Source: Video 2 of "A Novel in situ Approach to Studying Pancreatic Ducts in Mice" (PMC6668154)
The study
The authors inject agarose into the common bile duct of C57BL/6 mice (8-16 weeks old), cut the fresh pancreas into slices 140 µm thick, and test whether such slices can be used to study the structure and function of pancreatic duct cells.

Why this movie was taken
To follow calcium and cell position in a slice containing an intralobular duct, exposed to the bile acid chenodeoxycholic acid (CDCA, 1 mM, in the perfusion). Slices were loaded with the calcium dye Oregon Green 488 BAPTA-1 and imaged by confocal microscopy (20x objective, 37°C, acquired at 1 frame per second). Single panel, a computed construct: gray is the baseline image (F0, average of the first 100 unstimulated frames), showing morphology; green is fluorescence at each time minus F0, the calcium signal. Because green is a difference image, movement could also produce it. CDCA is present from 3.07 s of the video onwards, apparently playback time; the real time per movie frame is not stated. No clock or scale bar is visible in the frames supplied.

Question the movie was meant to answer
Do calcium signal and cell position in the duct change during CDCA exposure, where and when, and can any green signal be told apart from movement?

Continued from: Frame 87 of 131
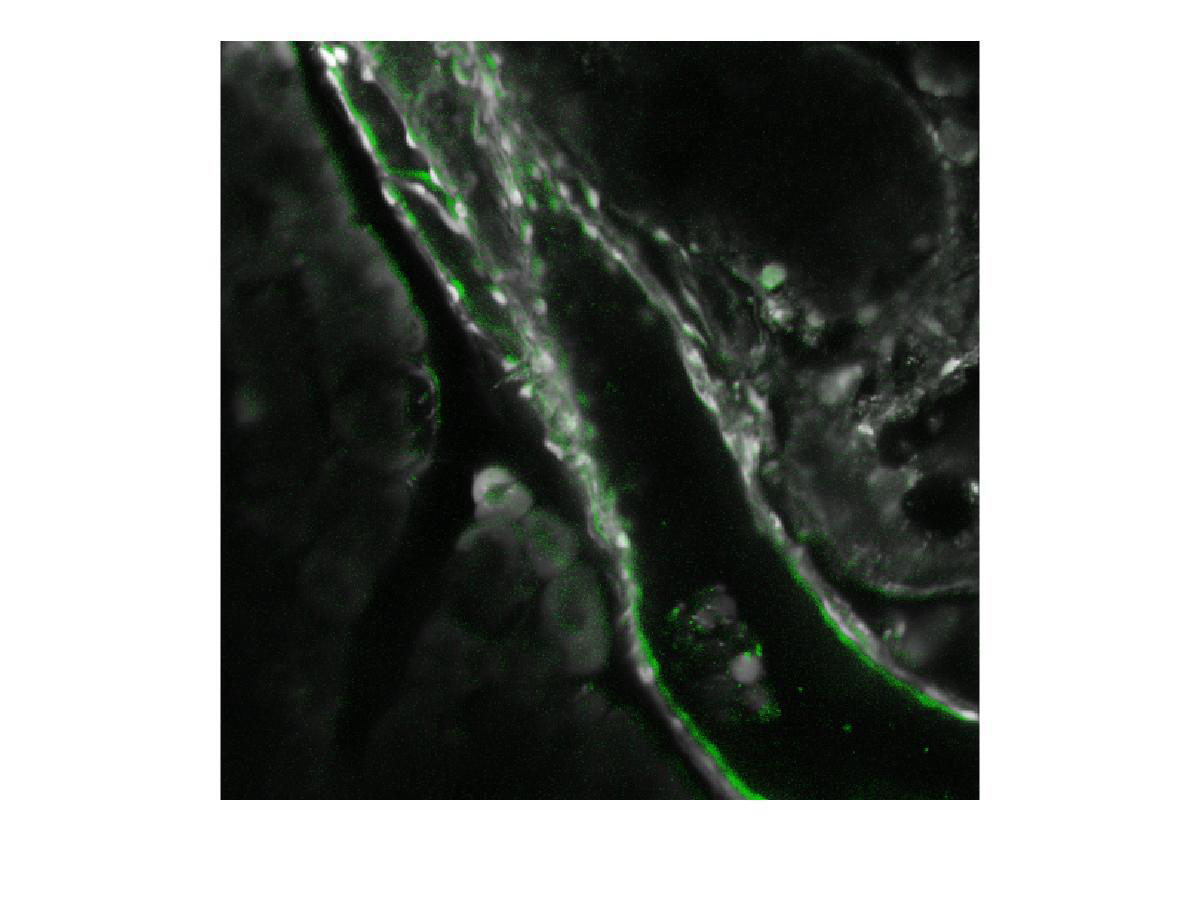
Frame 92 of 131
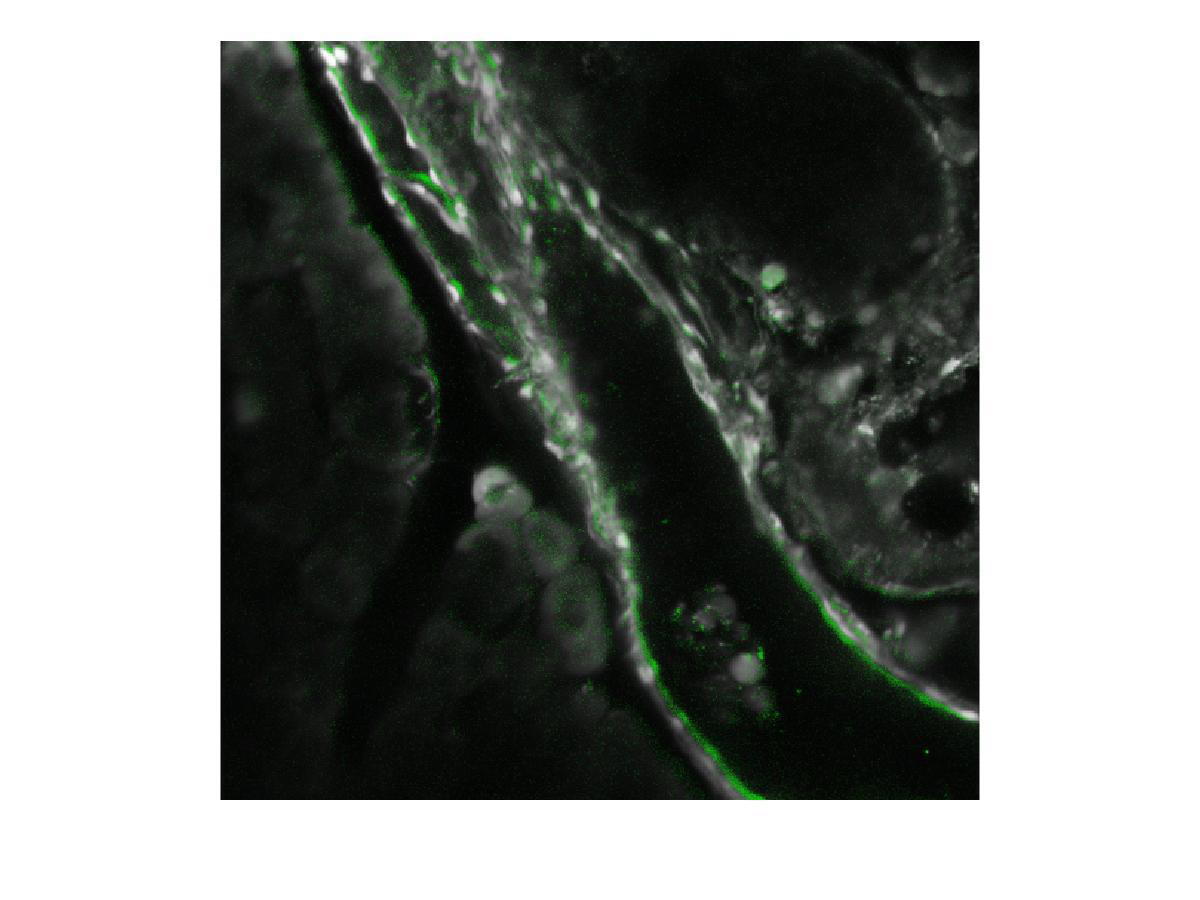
Calcium in the first duct wall continues to fall back, and its walls begin to differ: the first wall's displacement starts to ease while the opposite wall's largely holds. The thick wall keeps weak, patchy signal at about 40% of its peak, down from half, consistent with pumps clearing more calcium than release or entry supplies. There is neither renewed recruitment of neighbouring cells nor a delayed, sustained calcium rise.

The lumen-facing band on the lowest first wall is down to about two-thirds of its maximum, while that on the opposite wall keeps nearly nine-tenths, as do the slender strand's edge and the rim across the gap. Bands outlasting the wall's interior signal strengthen the case that they mainly mark tissue that has moved or swollen inward. The loose luminal cells lose some specks, especially at the cluster's lower end, and one of the free specks in the lumen disappears, probably by drifting out of focus. The isolated round cell stays elevated, independent of the duct.

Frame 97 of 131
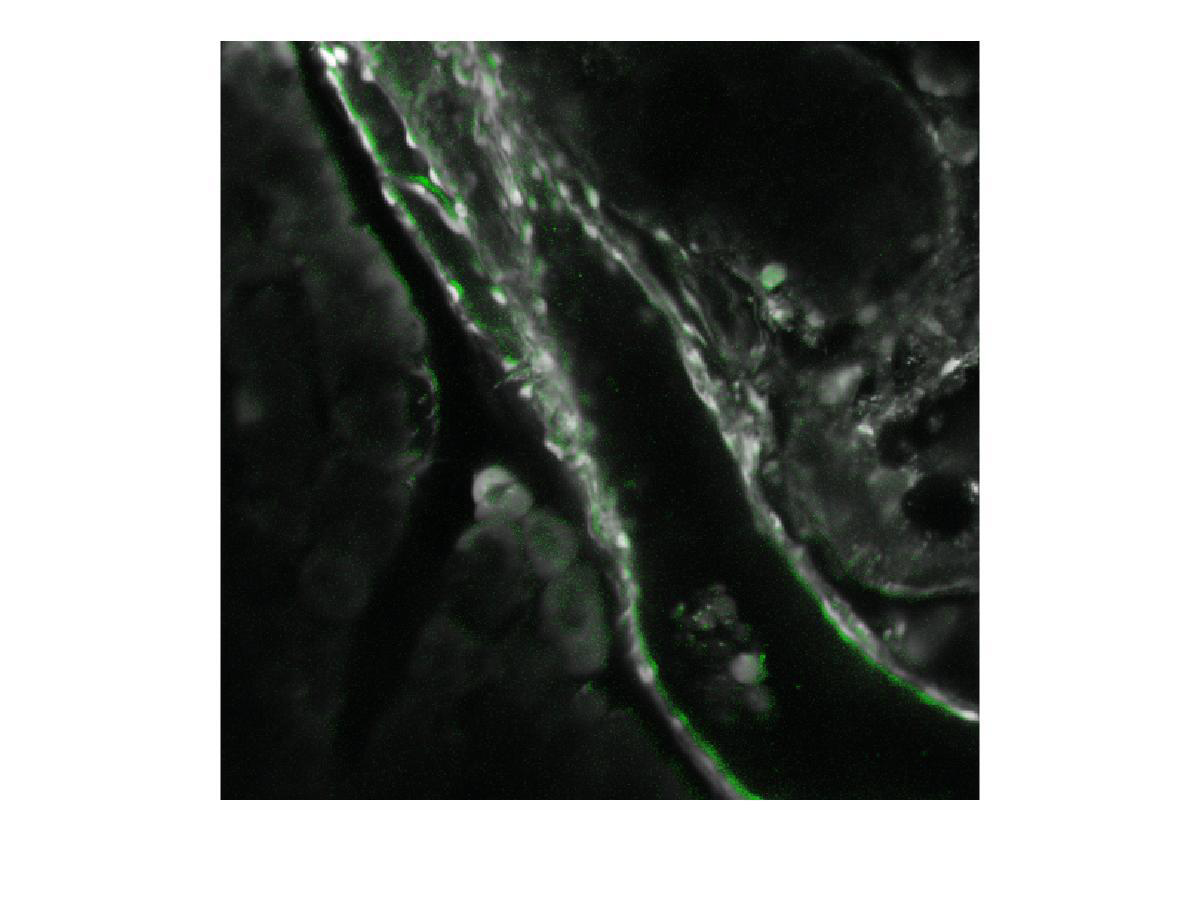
The duct is starting to relax toward its resting position, as the last calcium signal in the thick first wall ebbs to under a third of its peak. Its small patches thin without any new group of cells lighting up, consistent with pumps returning calcium toward rest.

The lumen-facing bands on both lower walls fade over this interval, to half to two-thirds of their maximum, and their inner borders draw back slightly toward the original outlines. The slender strand's edge and the rim across the gap fade more slowly with them, as expected if one displacement is now reversing. The faint signal in the rounded, probably acinar cells and the converging strands also weakens, so dye bleaching, dye loss or a small focus change could add to the decline, but loss of dye alone would not move the bands' borders. The loose luminal cells lose more specks around mid-interval, and another free speck fades within two frames, probably by leaving the focal plane. The isolated round cell stays elevated. A delayed, epithelium-wide calcium rise to CDCA is still absent.

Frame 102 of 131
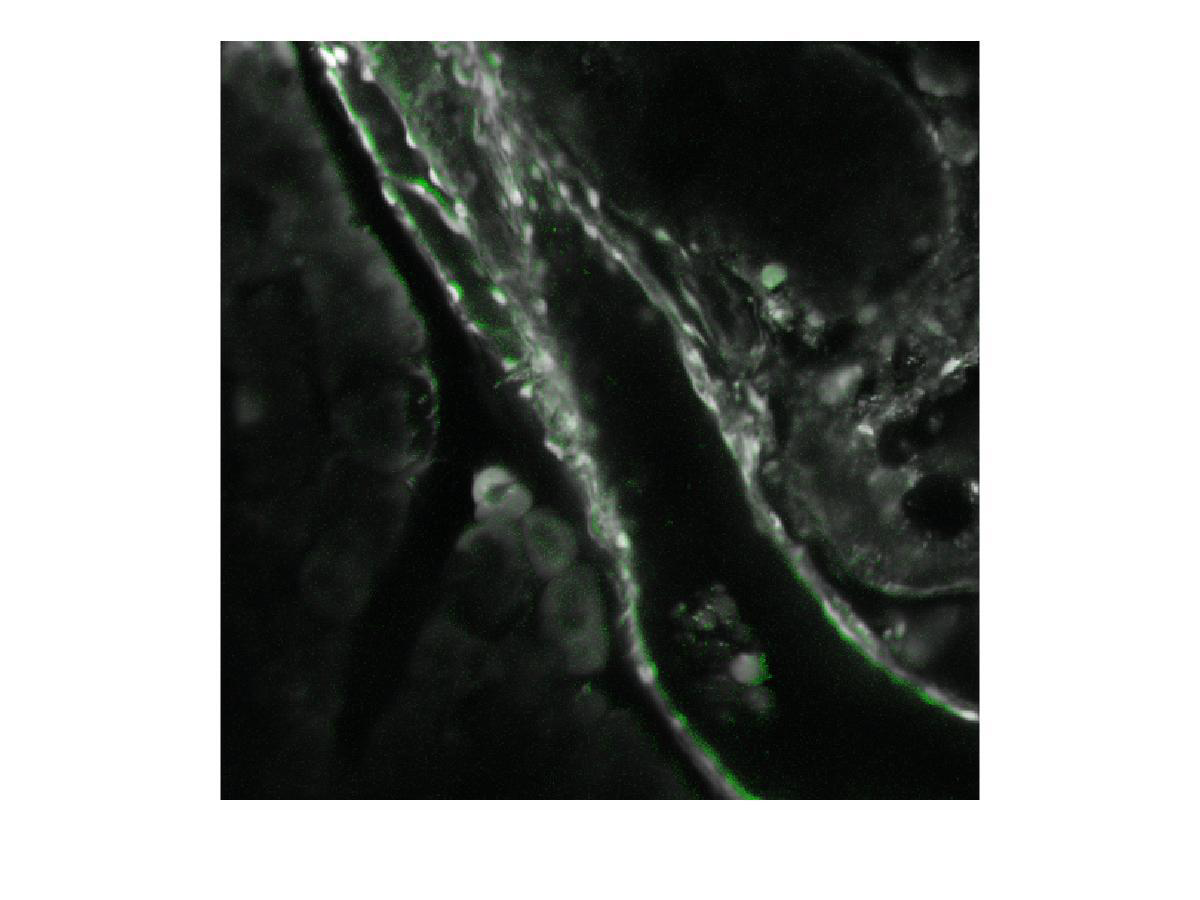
The duct walls are drawing back toward their baseline positions, while the first wall's calcium signal fades close to rest. The lumen-facing bands on both lower walls lose about a third of their remaining signal, and their peaks and inner borders retreat toward the original outlines by about a micrometre. A returning wall should do exactly this, whereas bleaching would dim a band without moving it. The slender strand's edge and the rim across the gap decline at the same pace, so the whole displacement is probably reversing together.

The thick first wall keeps a few faint patches, now about a fifth of its peak, and no run of neighbouring cells lights up. The rounded, probably acinar cells dim as well, which may be calcium clearing, tissue settling back in depth or slow dye loss. The larger luminal cell keeps its one-sided rim, so it has not returned with the walls, and the isolated round cell remains elevated. There is still no delayed, duct-wide calcium response to CDCA.

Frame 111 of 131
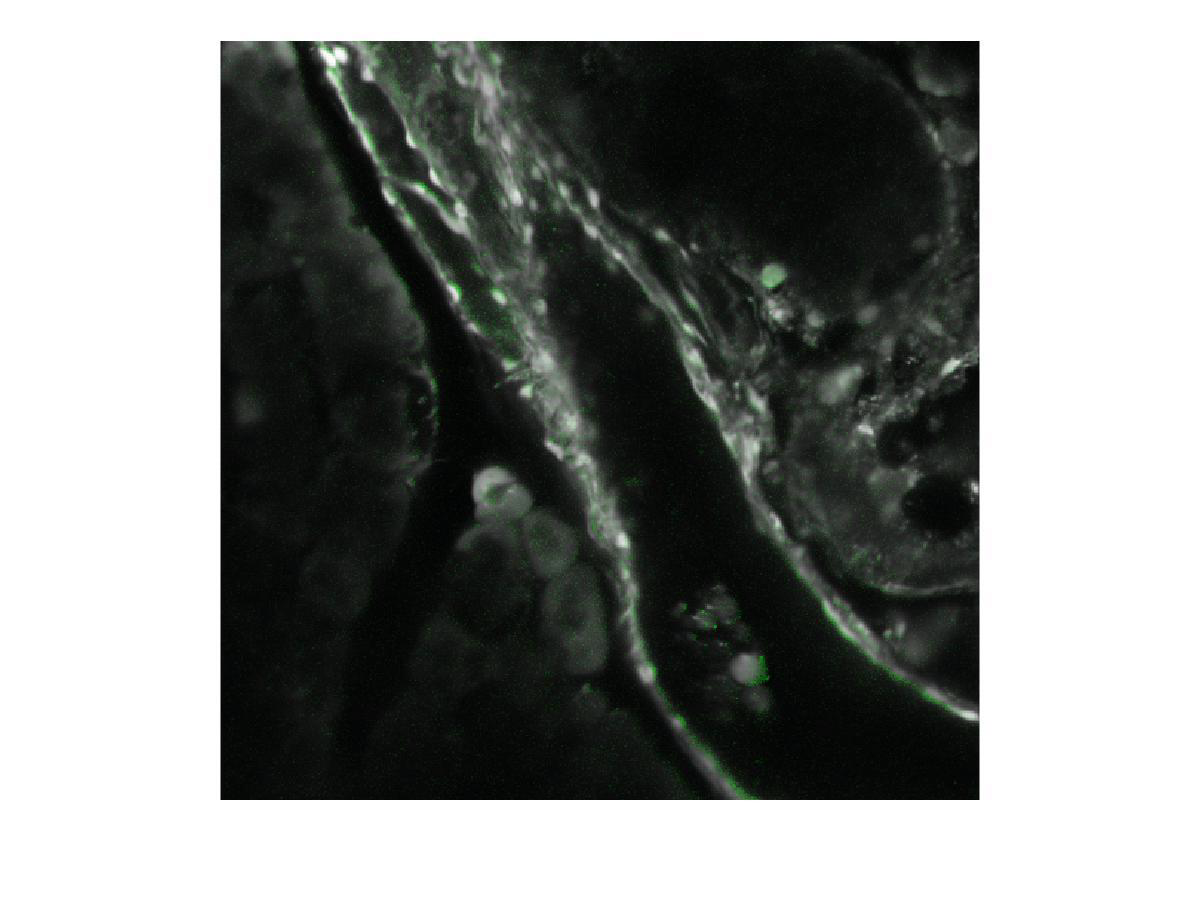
The lower duct walls continue to relax toward their resting position, while the epithelium stays close to calcium rest. The lumen-facing bands on both lower walls become thinner and patchier, down to about a fifth of their maximum by the current frame, and they lie closer to the original wall outlines, so the return is well advanced but not complete. The slender strand's edge and the rim across the gap follow. The rounded, probably acinar cells fade more slowly, keeping nearly half of their rise, so general dye bleaching, dye loss or focus drift cannot account for most of the change in the bands.

The thick first wall keeps only faint specks, with no renewed recruitment of neighbouring cells, as expected if pumps hold calcium near baseline. A diffuse patch persists between the lower converging strands, perhaps a local calcium rise or tissue that has moved into a formerly dark space. The isolated round cell stays elevated, and the larger luminal cell keeps its one-sided rim. No delayed, duct-wide response to CDCA appears.

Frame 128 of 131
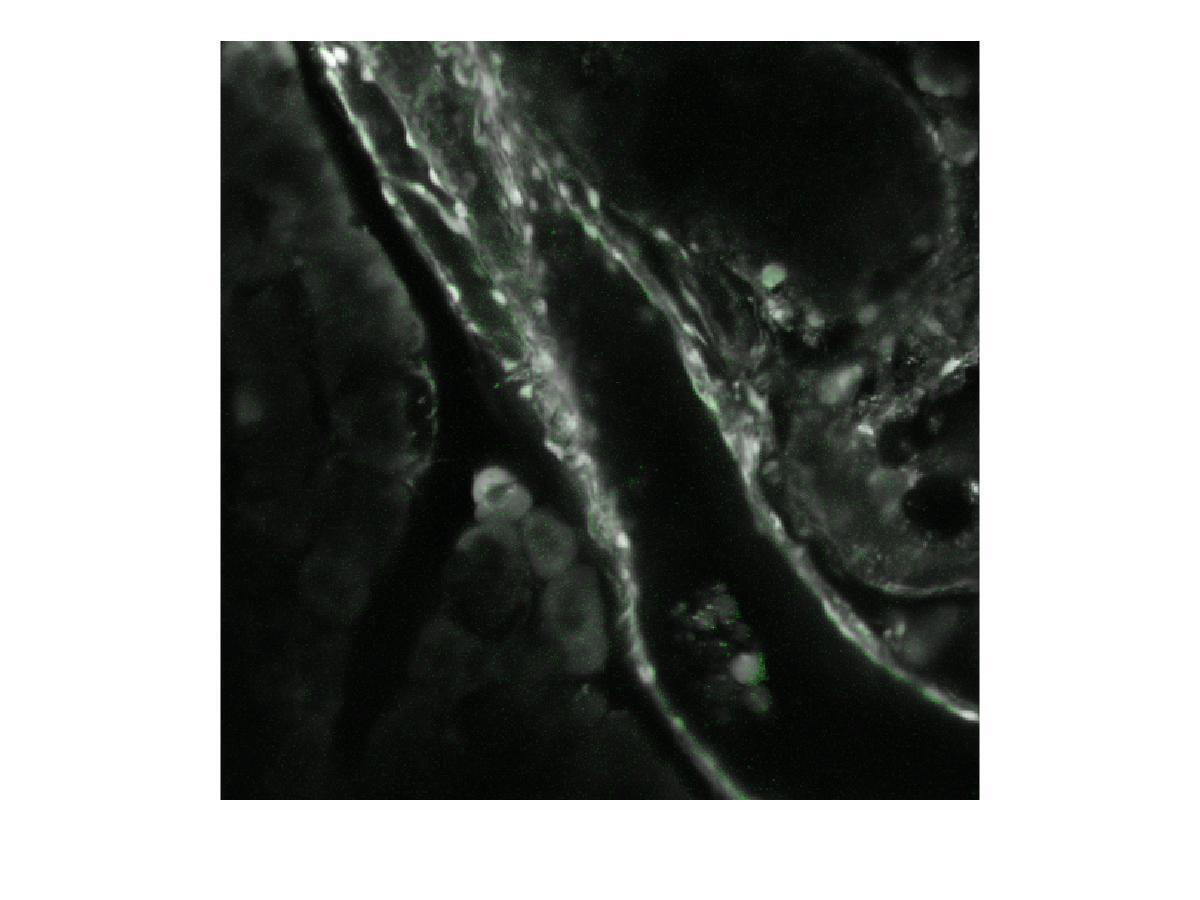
The lower duct has nearly returned to its baseline position, with no sign of renewed calcium signalling in its epithelium. The lumen-facing bands on both lower walls gradually thin to faint, broken traces, about 5% of their maximum. The larger luminal cell keeps its rim, so a general loss of dye signal is unlikely to explain all of this, although bleaching or focus drift may contribute. The inward displacement was therefore largely reversible.

Higher up, the opposite wall keeps a faint lumen-facing edge that fluctuates and is briefly clearer from about mid-interval along its upper and middle stretch. Its outline shape favours a small residual shift, but calcium in a few lining cells is possible.

The diffuse patch between the lower converging strands fluctuates and weakens, so it was not stable. The thick first wall keeps only specks. The isolated round cell, bright through most of the movie, now loses about a third of its remaining signal over the last part of the interval. Its calcium may be falling or its dye leaking or bleaching, independently of the duct. A sustained, duct-wide calcium response to CDCA is still absent.

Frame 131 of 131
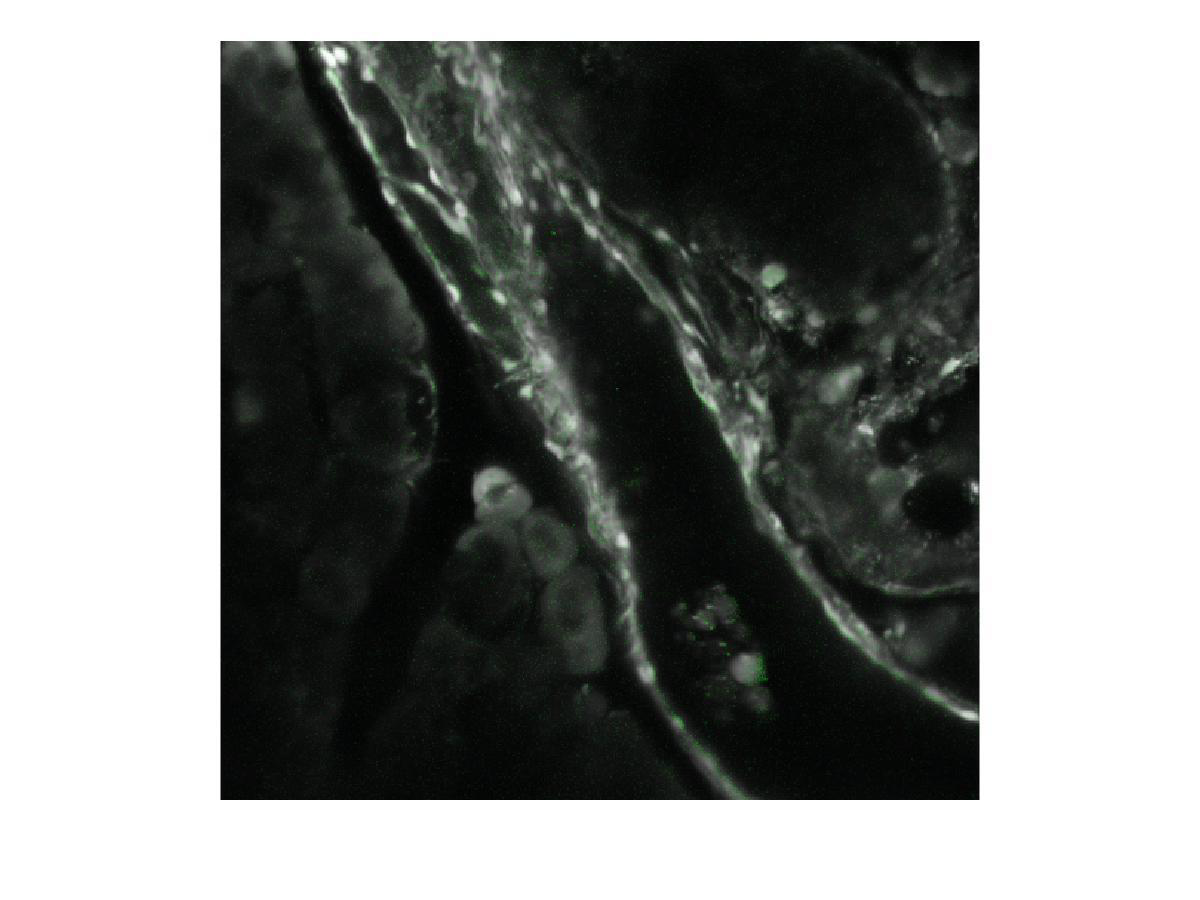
The duct ends the movie in a steady state: no group of epithelial cells raises its calcium, and the tissue does not move visibly over these last frames. The first wall keeps only scattered specks, and the lower walls keep faint, broken lumen-facing traces, so their near-return to baseline position holds. The thin edge on the middle of the opposite wall also persists without spreading into the wall, which still favours a small local shift over calcium in its cells. The small changes between the converging strands are no larger than flicker, and the isolated round cell is still above baseline, at about half its starting level.

Across the movie, the best candidate for a CDCA response is the regional, fluctuating rise inside the thick first wall. It began before most of the edge bands, was highest at frame 69 while they were still growing, and had fallen to half by about frame 87, when the bands were still near their maximum. That difference in timing suggests calcium and displacement were partly separate, but movement may have contributed to both. The slower, fainter rise in the rounded, probably acinar cells followed the displacement more closely, so a depth change is as likely there as calcium. Bile acid penetration or dye loading could have limited the response, though neither is tested here.

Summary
Pancreatic duct cells secrete bicarbonate-rich fluid under partial calcium control, and bile acid reflux can disturb that control. Through about frame 48, the walls stayed near baseline apart from local, asynchronous signals, most evident where the two walls converge. From frame 50, signal appeared along the first wall, beside the rounded, probably acinar cells, reached the thick stretch above by frames 57-59, was highest at frame 69 and fluctuated through about 82. This probably reflects calcium release or entry working against pumps, with movement adding to it. The rounded cells rose faintly and more slowly, to nearly three times their early level by frames 76-82. From frame 63, lumen-facing bands developed on the lower first wall, then on the lower opposite wall by frame 68, and a thinner edge followed along the upper opposite wall. These fit inward displacement or swelling of about 3-5 µm per wall, in a lumen roughly 105 µm wide. By frame 92 the thick wall was at about 40% of its peak while the bands kept 60-90%. The bands then faded and drew back from about frames 90-97 and were nearly gone by 128, so the displacement was largely reversible. No sustained, duct-wide calcium rise appeared. These are frame numbers because real time per frame is unknown.

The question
The movie answers this partly. Position very probably changed: frames 73 to 92 show signal on the lumen-facing edges of both lower walls, over formerly dark lumen, and the bands retreat toward the original outlines by frames 102 to 128. Calcium probably rose regionally inside the thick first wall (frames 57-82): the signal followed the wall's own brightness, no sideways shift of the baseline image reproduced it, and it faded before the bands did. In the wall just below, a similar filling signal came first and an edge band replaced it. Shape and timing therefore separate the two in part, but movement in depth of textured tissue can also produce patchy interior signal, so the calcium rise is not proven. CDCA as the cause is not established either. Its start at 3.07 s would be frame 46 if playback were 15 frames per second, just before the first wall brightened, but frame 92 at 30, after the response; the playback rate is not given here. There is also no vehicle control, and local signals occurred earlier.

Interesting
1. Both lower walls appear to move toward the lumen and then largely return, narrowing it by somewhat less than a tenth. Facing edges argue against a simple sideways slide. A uniform focus change also fits poorly, because in a companion depth stack of the same duct the neighbouring plane that reproduces one wall's band does not reproduce the other's; tilt or local deformation remains possible. Duct narrowing, epithelial swelling or pressure from surrounding tissue could be the cause. I am fairly confident of displacement but not of its cause. Raw-frame tracking with a calcium-insensitive membrane dye, repeated z-stacks during perfusion and a vehicle run would test it.

2. Signal extended along one wall while most of the opposite wall did not fill. This could reflect cell-to-cell spread, uneven bile acid access or uneven movement. The rounded, probably acinar cells beside the active wall rose later and outlasted it, which could be a slow calcium response or a shift in depth. Confidence is low to moderate. Motion-corrected ratiometric imaging, gap-junction blockers and a tracer in the perfusate would help separate these.

3. Small cells or strands where the walls converge flickered asynchronously early on, and may be stromal, vascular or duct cells with spontaneous calcium release. I am moderately confident that the activity is local, but less so of its origin or cell type. Longer unstimulated recordings, store depletion and staining for duct, stellate and vascular markers would test this.

